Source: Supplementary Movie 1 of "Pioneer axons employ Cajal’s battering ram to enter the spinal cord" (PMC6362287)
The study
The authors film living, anaesthetised zebrafish to ask how the first (pioneer) axons of dorsal root ganglion (DRG) sensory neurons behave at the dorsal root entry zone (DREZ), the interface between the peripheral nervous system and the spinal cord.

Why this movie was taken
It is part of the basic description in untreated Tg(gfap:gfp); Tg(sox10:mrfp) animals. Both panels are greyscale. Left: sox10:mrfp, membrane-tagged red fluorescent protein in all DRG cells, neuron and glia; the red circle marks the navigating pioneer axon. Right: gfap:gfp, GFP in the radial glia that line the edge of the spinal cord; the available text does not say what the red circle marks here. Spinning disk confocal imaging of the trunk, one z-stack every 5 min; excerpt from a 24-h recording from 48 to 72 h post fertilization. The printed clock runs from 0 to 595 min. No scale bar is visible.

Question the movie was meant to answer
How do the position, speed and shape of the pioneer axon tip behave over time relative to the spinal cord edge, and does the radial glial signal there change or stay the same?

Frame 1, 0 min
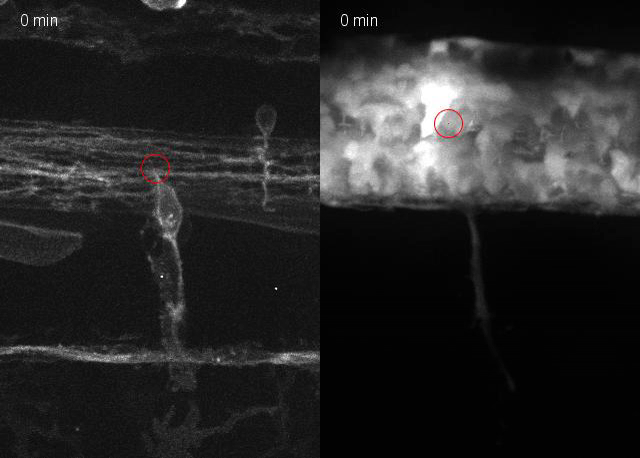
A dorsal root ganglion neuron is beginning to build the link between body and spinal cord. These neurons arise from the neural crest and extend two processes, a peripheral one that gathers touch and other somatosensory input and a central one that must enter the cord at the DREZ. Other work shows that this first central axon is guided by a growth cone, an actin-rich tip that probes and pulls. It has to cross a boundary of basal lamina and radial glial endfeet, and later axons follow its path.

Here the sox10:mRFP membrane outlines a spindle-shaped DRG cell body beside the cord, with a short central process ending in the marked tip. Labelled cells and processes extend ventrally from it, probably the peripheral axon and nerve-associated glia. The tip overlaps longitudinal fibres of the cord, but in this projection that cannot distinguish contact from entry.

The gfap:GFP radial glia form a dense, continuous-looking sheet with uneven brightness between cells and no evident gap. A thin GFP-positive process leaves the cord ventrally, possibly along the motor root. The circle here does not match the axon tip's position, so I treat it as unexplained.

The test is whether the tip travels, pauses or changes shape at this border, and whether the glia change with it.

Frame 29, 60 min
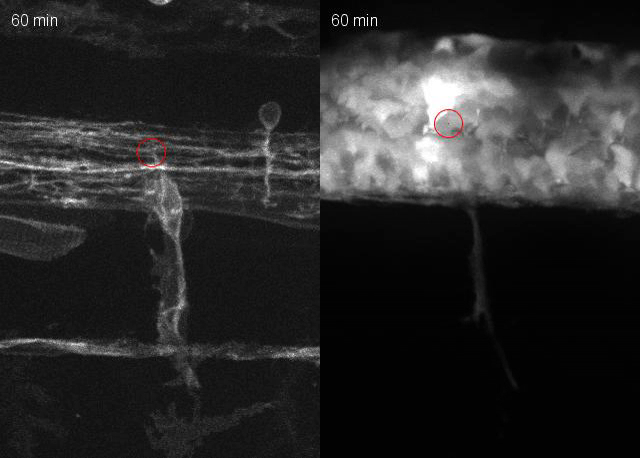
The pioneer axon stays near its starting point for about the first half hour, then extends a short process dorsally past the brightest longitudinal fibre. By 40 min a thin mRFP-labelled stub projects beyond that fibre, and it is still there at 60 min. The whole cord shifts slightly dorsally too, so only part of the tip's displacement is real advance. A pause followed by a short extension fits a growth cone that probes with actin protrusions before gaining a hold, though actin is not labelled. Membrane brightens at 40 to 45 min where the stub meets the fibre, perhaps through adhesion or simple overlap; entry remains unproven.

Beside the neuron, a fainter sox10-positive membrane becomes more distinct along the soma from 30 min, possibly a satellite glial cell spreading, or a change in focus. The radial glia vary in brightness and outline, but their sheet shows no clear lasting opening that follows the tip.

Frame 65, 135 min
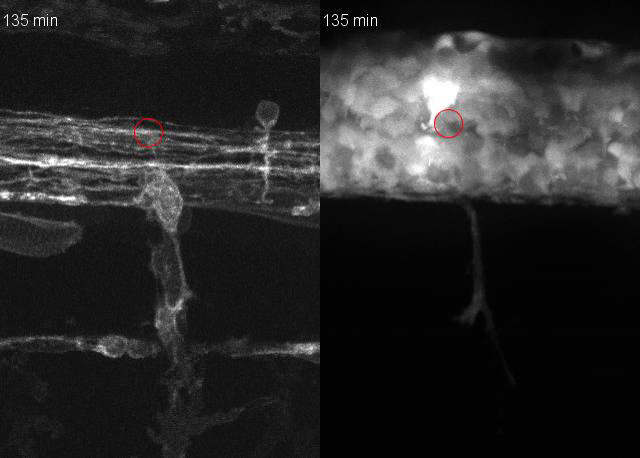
The pioneer axon has resumed its dorsal advance and now reaches the upper longitudinal fibres. The brightest fibre hardly moves, so most of this advance, just over a quarter of a soma length, is real growth. The tip creeps until 95 min, makes its largest step by about 100 min, then slows. A faint process still links it to the soma. Uneven extension fits a growth cone probing and then gaining traction, though neither actin nor adhesion is visible. Brighter membrane at the tip around 120 min may be fibre overlap, and entry remains unproven.

On the longitudinal nerve, a sox10-positive cell, probably a Schwann cell, rounds into a sphere by 120 to 130 min, and two rounded cells lie in its place at 135 min. Rounding followed by a pair is the sequence of mitosis, so the nerve's glia are probably multiplying as the axon grows.

The radial glia lose some contrast across the sheet by 135 min, perhaps through focus. Within that sheet, one small patch dorsal to the tip, inside the fixed circle, dims by about a fifth between 60 and 90 min and stays dim. The axon has not reached it, so glial movement, a fall in GFP or a depth shift could each explain it.

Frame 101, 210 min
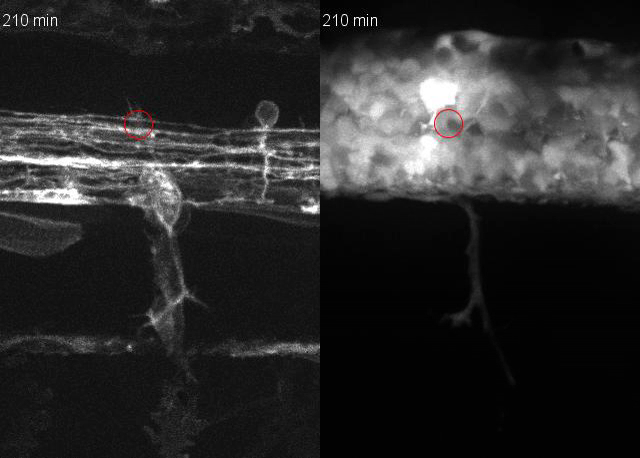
The pioneer axon slows sharply: its tip hardly moves until about 160 min, then creeps about a quarter of a soma length by 210 min, as much along the cord as dorsally, to the cord's uppermost labelled fibres. The brightest fibre stays put, so this is real growth. From about 185 to 195 min the tip extends fine protrusions, and by 210 min one thin spike projects past the last fibre. This looks like a filopodium, probably actin-driven and sampling territory ahead. Passing these fibres in projection does not show entry; the axon could still be running over the cord surface.

Along the peripheral path, the border between two sox10-positive cells becomes a sharp oblique line with spikes at both ends, probably glia remodelling contact. On the longitudinal nerve, the rounded pair flattens by 140 min on either side of a bright membrane partition that lasts beyond 180 min. This confirms that the probable Schwann cell divided and that its daughters are spreading along the nerve again.

The radial glia regain contrast, favouring a focus shift for the general loss. The patch in the fixed circle stays dim, however, and from about 200 min a neighbouring area, roughly half a soma length from the tip along the cord, begins to darken too. Local glial rearrangement could do this; the cause is not shown.

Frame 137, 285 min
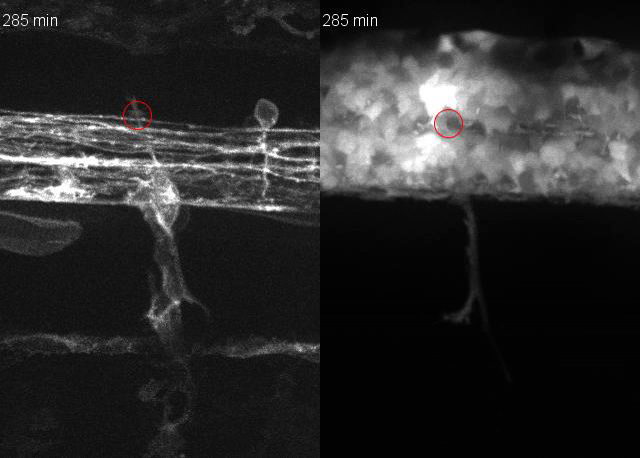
The pioneer axon makes one more short advance, then stalls. Its tip clears the uppermost labelled fibre by about 235 min and barely moves through 285 min. The long spike gives way to a small, fuzzy tip with short projections, which fits a growth cone probing in place, perhaps building adhesion or force. In other zebrafish, pioneer growth cones stop their dorsal climb and then enter at the level of the dorsolateral fasciculus (PMC5397050), so this may be the entry site; if the panels align, the tip lies well within the radial glial sheet. Entry itself is not shown.

The pioneer shaft brightens: by 260 to 270 min a straight mRFP-positive process runs from the soma across the brightest fibre in line with the tip. Over the ganglion, a separate, brighter sox10-positive membrane spreads from about 250 min and reaches along the ventral cord edge. It may be a DRG glial cell or an oligodendrocyte-lineage cell, which this reporter also labels (PMC9207214).

The radial glia change beside the stalled tip. The patch in the fixed circle stays dim and the adjoining area loses about 40% of its early GFP signal, more than almost anywhere else in the sheet. Rearranging glia would fit, but lower expression or a depth change could look similar.

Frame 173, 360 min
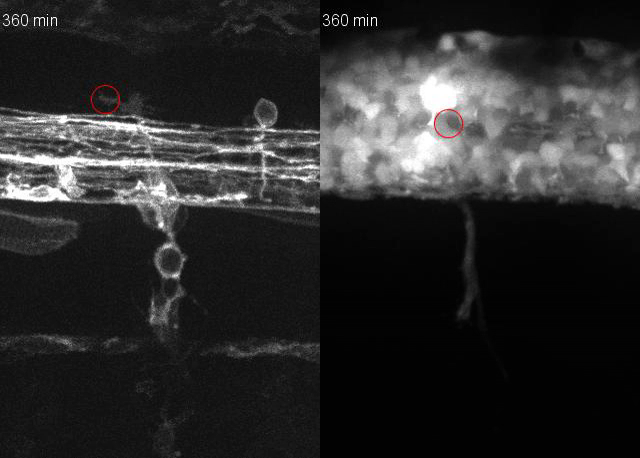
The pioneer axon ends its stall by changing direction. Until about 320 min its tip only ruffles in place, sending short protrusions obliquely. By 335 min the marked tip leads along the cord's long axis as well as dorsally, and by 360 min it has moved just over half a soma length. From 325 min a much shorter process points the opposite way from the same spot, and a fuzzy membrane patch stays there, so the growth cone probably spreads in both directions at once and one side pulls ahead. DRG central axons are known to project both ways along the cord after entering it. The turn at this level therefore suggests that the axon entered near its stall site, but depth is still not seen. A thin shaft runs from the soma to the upper fibres.

On the peripheral path, an elongated sox10-positive cell, probably glial, shortens from 295 min and is a sphere by about 335 min, tethered at both ends. This suggests mitotic rounding, though no division is visible and cell stress could look similar.

The dim glial patch in the fixed circle and the dark area beside it persist without spreading further as the axon turns. Outside the cord, the GFP-positive process draws in its side foot.

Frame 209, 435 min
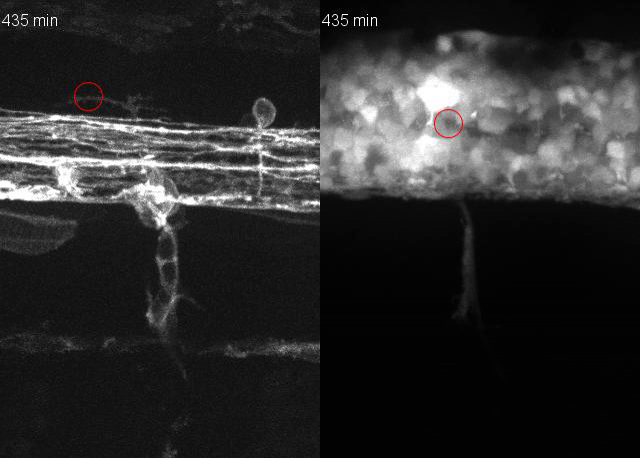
The pioneer axon now grows along the cord's long axis instead of dorsally. Its marked tip creeps forward until about 410 min, then nearly stops, and a thin shaft becomes clear behind it. At the turning point the fuzzy membrane patch thins into branched processes. Fine spikes on the opposite side come and go, lengthen from about a third of a soma length near 365 min to about half by 435 min, and remain shorter than the leading arm. This strengthens the case for bifurcation into two unequal longitudinal arms, though the second could be transient filopodia. Such arms are typical of DRG central axons within the cord, but this projection still cannot show depth.

On the peripheral path, the rounded sox10-positive cell divides: two small spheres replace it by 370 min and elongate by 385 min into stacked daughters sharing a membrane border. This confirms mitotic rounding and argues against stress. The cell is probably glial, adding cells along the growing nerve.

The radial glia keep their mosaic and the dim areas near the turning point do not clearly widen. A small GFP-bright spot appears beside the circled patch around 395 min and persists, its cause unclear.

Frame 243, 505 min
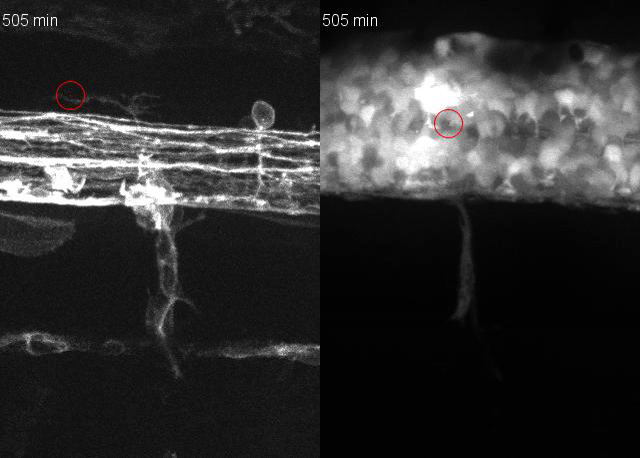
The pioneer axon is still extending along the cord, but by advance and withdrawal rather than steady growth. Its marked tip moves forward by about two fifths of a soma length to 455 min, pulls back partway by 480 min, then regains most of that ground by 505 min. Such cycles fit a growth cone whose actin protrusions only sometimes gain a lasting hold. Behind it, the branched tuft at the turning point persists and shows clearer forks, but its spikes do not lengthen into a matching opposite arm. That leaves bifurcation plausible but incomplete, and depth is still unresolved.

Over the ganglion, the very bright sox10-positive cell puts out a ragged process that crosses the brightest fibre, bends and straightens, while a hooked protrusion appears on its flank. The paler soma outline stays visible beneath, so these probably belong to a DRG glial or oligodendrocyte-lineage cell rather than the neuron. Oligodendrocyte progenitors are known to contact the DREZ after pioneer entry (PMC9207214). A faint sox10-positive process lengthens ventrally. On the longitudinal nerve, another probable Schwann cell rounds around 470 to 480 min and is elongated by 505 min with a sharp membrane border at one end, perhaps after dividing.

The radial glia sharpen across the sheet, probably through focus, while the dim areas near the turning point persist.

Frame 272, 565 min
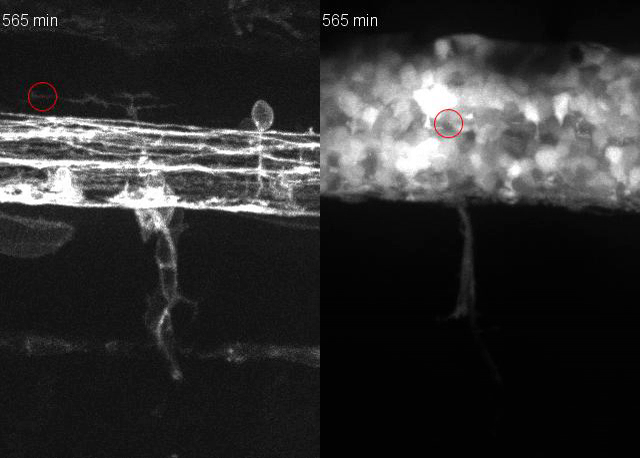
The pioneer axon is still lengthening along the cord by uneven steps. Its marked tip creeps forward to about 535 min, slips back slightly through 555 min, then jumps ahead by 565 min, a net gain of roughly half a soma length. A sudden step after a stall fits a growth cone finally gaining a hold, though adhesion is unlabelled. At the turning point, the tuft flattens along the cord, and from about 550 min a thin process reaches roughly three quarters of a soma length the opposite way, somewhat farther than before. This strengthens bifurcation into two arms, but the second may not last.

The bright sox10-positive cell over the ganglion draws in its hooked protrusion while its ragged dorsal process persists. The divided, probably glial daughters stay stacked on the peripheral path. The longitudinal nerve fades along its length, more likely from focus drift than general cell loss, but one sox10-positive cell on it begins to break into small bright lobes by 560 to 565 min.

The radial glia keep a continuous sheet, and the dim areas near the turning point do not widen. If the panels align, the fixed circle overlies the shaft where the axon stalled and turned, so it may mark the proposed entry site.

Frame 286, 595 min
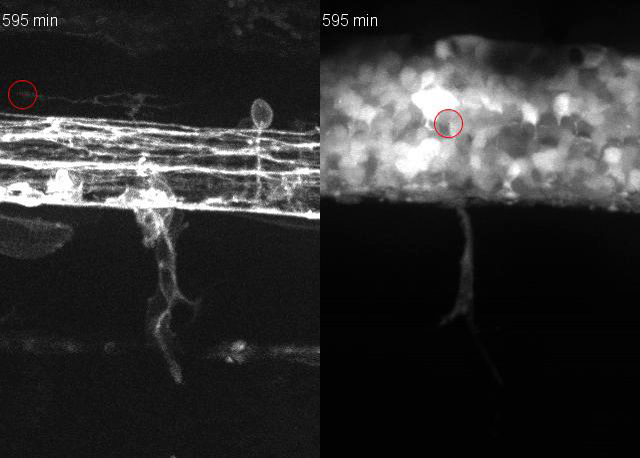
The pioneer axon makes another quick step along the cord, then stalls. Its marked tip creeps until 575 min, covers most of the gain by 585 min, and barely moves through 595 min, for a net advance of just over a third of a soma length. This again fits a growth cone that advances when it gains a hold. The opposite-pointing process persists without clearly lengthening, so two-way branching remains likely but the second arm is still immature.

On the peripheral path, the border between the divided, probably glial daughters tilts and shrinks to a small spot, perhaps as they slide past each other. On the longitudinal nerve, a sox10-positive cell is now a bright cluster of four or more rounded lobes. It never forms the smooth sphere and pair seen in dividing cells here, so fragmentation through cell death is more likely, though no death marker is present.

The radial glia change again near the turning point: the dark area beside the circled patch shrinks after 565 min, and by 590 min brighter GFP signal fills half of the circle. This suggests neighbouring glia spreading back over the site, although a depth change remains possible. Entry is not directly shown.

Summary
A DRG sensory neuron connects skin to spinal cord by sending a pioneer axon centrally, with a growth cone that probes, grips and pulls at the cord border. Here the neuron's tip paused for about 30 min, then grew dorsally in uneven steps, reaching the upper longitudinal fibres by 135 min and clearing the last by about 235 min. It stalled with short protrusions until about 320 min, then turned along the cord. A short process pointed the opposite way from 325 min. From 335 to 595 min the marked tip advanced just over one and a half soma lengths, with stalls, withdrawals and sudden steps, while the opposite process flickered and stayed shorter. This fits the two-way projection known for DRG central axons. Meanwhile a probable Schwann cell on the longitudinal nerve (120–140 min) and a probably glial cell on the peripheral path (335–385 min) rounded and divided. Radial glia kept a continuous sheet, but GFP fell locally near the stall site and partly returned at the end.

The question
The movie answers this partly. The tip's position and relative speed are clear: it moves dorsally (0, 135 min), stalls near 285 min, turns (360 min), then extends lengthwise (505, 595 min). Its shape changes from a short stub to a fine spike (210 min), a fuzzy probing tip, then a thin branched axon. The radial glial signal also changes: a patch at the fixed circle dims by about a fifth between 60 and 90 min, an adjoining area loses about 40% by 285 min, and both are partly covered by brighter signal by 595 min. The timing fits glia rearranging around the stalled axon, but the first dimming precedes its arrival, and a depth shift or lower expression could contribute. Entry is not seen directly. The stall and turn match the level at which other pioneer axons enter (PMC5397050), so entry near 320 min is likely; actin is unlabelled and depth is hidden.

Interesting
1. The two arms may start together and then grow unequally: processes point both ways within minutes of the turn, but only one extends steadily. I am fairly sure of the early opposite process and unsure that it lasts. Single-neuron labelling and longer filming would test this.

2. A bright sox10-positive cell spreads over the ganglion from about 250 min and later sends a ragged process dorsally. It could be DRG glia or an oligodendrocyte-lineage cell, which is known to reach the DREZ after pioneer entry (PMC9207214). I am sure of the cell's growth, unsure of identity. An oligodendrocyte-lineage reporter and views in depth could settle it.

3. The GFP-positive process outside the cord forks by 135 min, draws in its side foot by 360 min and extends it again by 595 min. It may belong to a CNS-derived glial cell exploring the motor root. I am fairly sure of the remodelling, unsure of identity. Motor axon and nkx2.2a reporters, with lineage tracing, would help.

